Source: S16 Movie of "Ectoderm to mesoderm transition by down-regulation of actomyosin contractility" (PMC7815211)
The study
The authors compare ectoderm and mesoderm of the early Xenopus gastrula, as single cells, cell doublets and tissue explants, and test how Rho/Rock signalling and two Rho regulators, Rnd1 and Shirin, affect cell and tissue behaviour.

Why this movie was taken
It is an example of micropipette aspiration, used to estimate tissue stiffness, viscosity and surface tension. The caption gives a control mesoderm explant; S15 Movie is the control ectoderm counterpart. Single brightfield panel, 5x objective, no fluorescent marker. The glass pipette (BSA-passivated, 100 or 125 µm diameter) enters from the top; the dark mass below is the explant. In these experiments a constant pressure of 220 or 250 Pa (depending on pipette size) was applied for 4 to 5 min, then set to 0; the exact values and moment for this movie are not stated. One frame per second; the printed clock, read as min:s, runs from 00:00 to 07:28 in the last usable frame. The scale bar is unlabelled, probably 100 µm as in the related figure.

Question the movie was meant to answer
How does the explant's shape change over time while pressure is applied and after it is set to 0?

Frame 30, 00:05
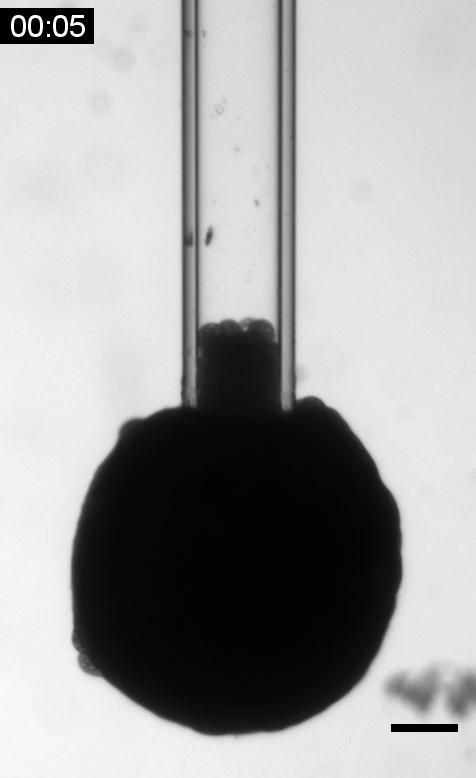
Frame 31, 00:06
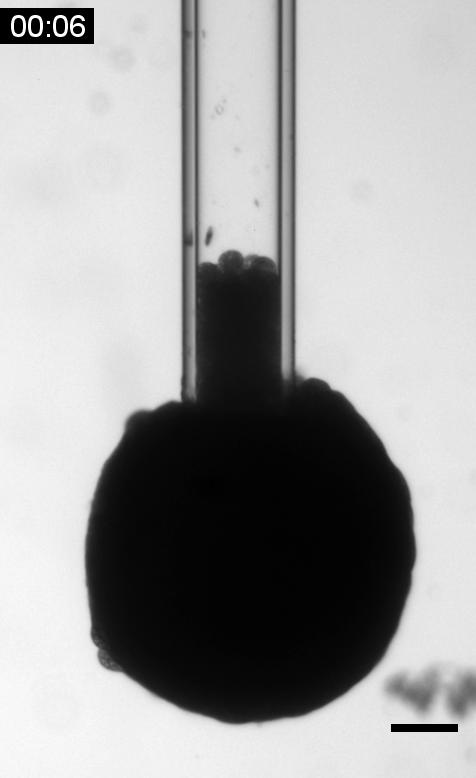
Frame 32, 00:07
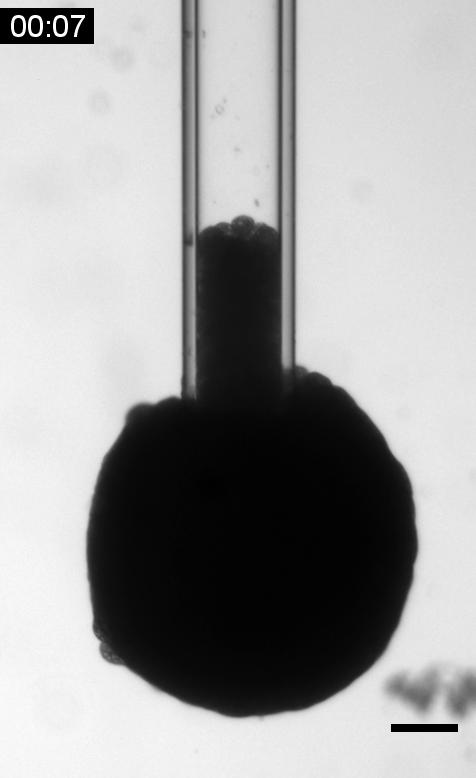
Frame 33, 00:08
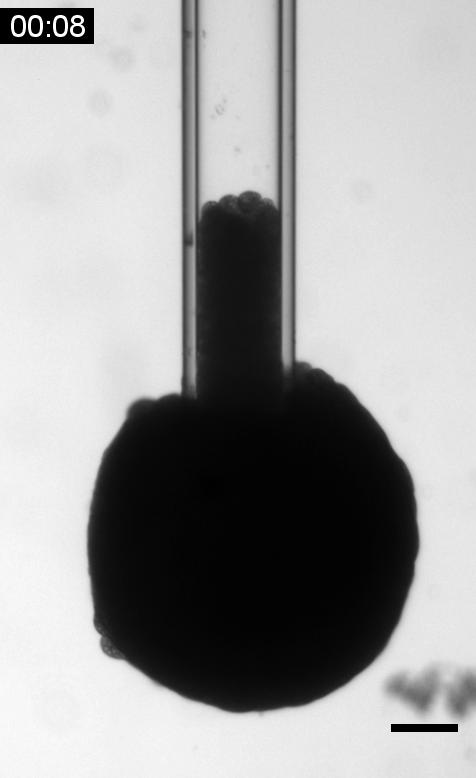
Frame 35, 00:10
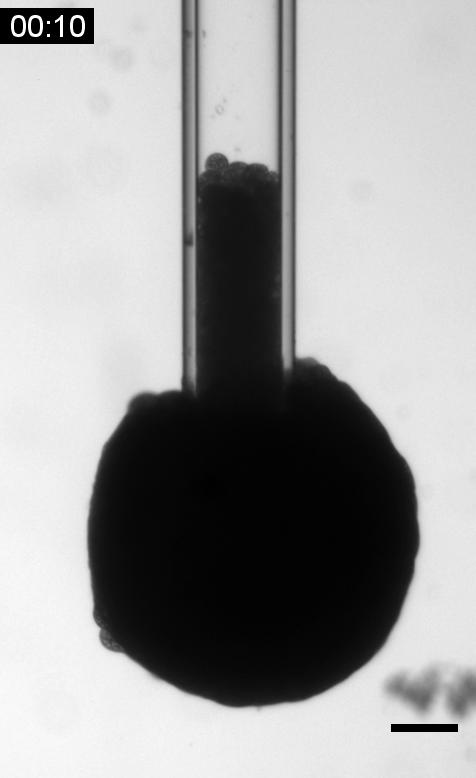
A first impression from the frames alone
Fast entry is not matched by fast recoil. In the frames, the tongue is about 335 µm long within seconds of sealing and about 460 µm by 00:16. After the reversal at about 04:22 it gives back only about 60 to 65 µm in the first minute and under a fifth of its peak by 07:28. Linear viscoelasticity predicts that a truly elastic fast step should recoil by a similar amount. Inference: much of the fast entry was not elastic. Cells may have yielded and slipped past one another at the mouth within seconds, stored stress may have relaxed during about 4 min of load, or the glass may hold the column. If rapid yielding is right, reading stiffness from the early jump would make this mesoderm look softer than it is.

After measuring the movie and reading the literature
Sucked-in embryo tissue barely springs back
One piece of frog mesoderm sucked into a glass tube slid in about 450 µm within 20 seconds but slid back only about 50 µm in the 20 seconds after suction stopped, so its fast entry cannot be read simply as elastic softness.

When frog gastrula tissue is sucked into a pipette, the first rush is usually read as elastic stretch and later creep as flow. An elastic stretch should spring back when suction stops. In this one mesoderm explant it mostly did not. Why is untested: cells cannot be seen, the hold was always about four minutes, and no pressure trace is given.

Measured in every frame, the tongue reached 330 µm by 00:08 and 449 µm by 00:20, peaked at 575 µm at 04:21, then lost 48 µm in 20 s, 72 µm in a minute and about 100 µm by the end. The 20 s ratio is 11% at any threshold tried, and the pipette stays put. Taking the entry curve as the tissue's compliance, linear theory predicts at least 450 µm of recoil at 20 s. A linear, time-invariant reading fails about ninefold, if pressure truly went to zero and the wall exerts no force.

The single ectoderm movie shows a milder form: 216 µm in, 54 µm back at 20 s, 90 µm at 60 s. Entry ranks mesoderm as softer (7.3 against 4.3 pipette radii); recoil does not, and per radius mesoderm recoils less (0.77 against 1.07 at 20 s). That is one explant each, in pipettes of different bore.

Rapid irreversible flow at the mouth is my leading explanation (about 45%), supported by plug-like influx. Two things count against it. Entry decelerates almost exponentially to a plateau under nominally constant pressure, as an elastic limit or a growing wall force would give. And on recoil the tissue near the mouth lags: 0.5 to 0.2 of tip motion, a lag absent on the left wall during entry but present on the right. Most of the column does slide with the tip, so simple pinning is excluded, and viscous drag proportional to length does not fit entry, but a wall force with a threshold remains possible (about 20%). Loss of elastic stress during the hold is the other live rival (about 30%), supported by irregular creep.

The paper plots this very curve in Fig 10B' and, in the passages read, treats the first 20 s as a 'passive' stiffness indicator without comparing it with recoil. Slow retraction in glass is known for spheroids; near-linear behaviour was reported for gastrula tissue at about 20-fold lower pressure. What is left is a modest caution, from one explant, about reading softness from entry length. Release after 3, 10, 60 and 240 s in matched pipettes would decide.

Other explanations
A. Elastic entry whose stress was lost during the ~4 min hold, about 30%. For: entry saturates; mesoderm creep nearly stalls and speeds up after about 70 s; ectoderm dips from 216 to 201 µm under load at 25-50 s. Against: nothing decisive. Missing test: release after 3-10 s.

B. Glass or mouth holding the column as main cause, about 20%. For: on recoil, wall-adjacent texture near the mouth lags on both sides (rows 360-375: 0.5 to 0.2 of tip motion, against about 0.7-1.1 higher up). On the left this lag is absent on entry (1.03, 0.93) and weaker in creep (0.73, 0.89); on the right it is also seen on entry (0.32, 0.21), so some may be tracker bias from the dark body. Net drive after release is also smaller (my estimate 73 vs 177 Pa). Against: static pinning of the whole column is excluded, since most wall texture slides back at 0.7-1.1 of the tip. Viscous drag simply proportional to length does not fit entry: at constant drive velocity x length should be constant, but it falls 26-fold from 00:06 to 00:20. A wall force with a yield stress is not excluded.

C. Incomplete reset or pressure overshoot at sealing, about 5%. Untested. Against: sharp kink at release; entry decelerates smoothly for about 15 s.

D. Measurement artefact, under 3% (threshold, drift checked).

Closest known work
Nearest: PMC10045894 (opened), cell-line spheroids. It says that in traditional glass pipettes spheroids 'remain stuck in the pipette and the tongue slowly retracts'; on their chip retraction is fast and mainly elastic, coated or not. Same: slow recoil in glass. Left as new: embryonic tissue, a measured entry/recoil ratio (0.105 at 20 s), and its conflict with a stiffness readout, in one explant.

PMC3011006 (opened): Xenopus gastrula dorsal marginal zone, -3.6 to -14.4 Pa, 0.4-1.1 radii; a linear power-law model fits well. Differs: about 20-fold lower pressure, intact embryo. Suction and release parameters were uncorrelated; slippage was suspected.

PMC11398538 (opened): vertex-model theory of tissue yield stress; no aspiration data.

The original aspiration papers (source refs 20, 21) did not come up in my searches and were not read, so novelty is uncertain.

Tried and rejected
Withdrawn from my first version: (1) 'recoverable elasticity is about the same in both tissues' holds only at 20 s in micrometres; mesoderm recoils less at 60 and 180 s and per radius. (2) Dismissing the near-mouth lag as tracker bias: on the left wall it is specific to recoil, so wall or mouth holding was raised.

Rejected as causes: pipette movement and threshold, static pinning of the whole column, viscous drag simply proportional to length on entry.

Unusable measurements: phase correlation along the near-uniform glass and patch correlation of the glass mark; centre-of-tongue texture (correlations mostly 0.4-0.85); body volume over the long hold, where loss (about 7.6e6 µm3) far exceeds tongue gain (about 1.5e6), probably because the explant is not axisymmetric. That also weakens the volume argument for the fast phase, where the mismatch is about 20%.

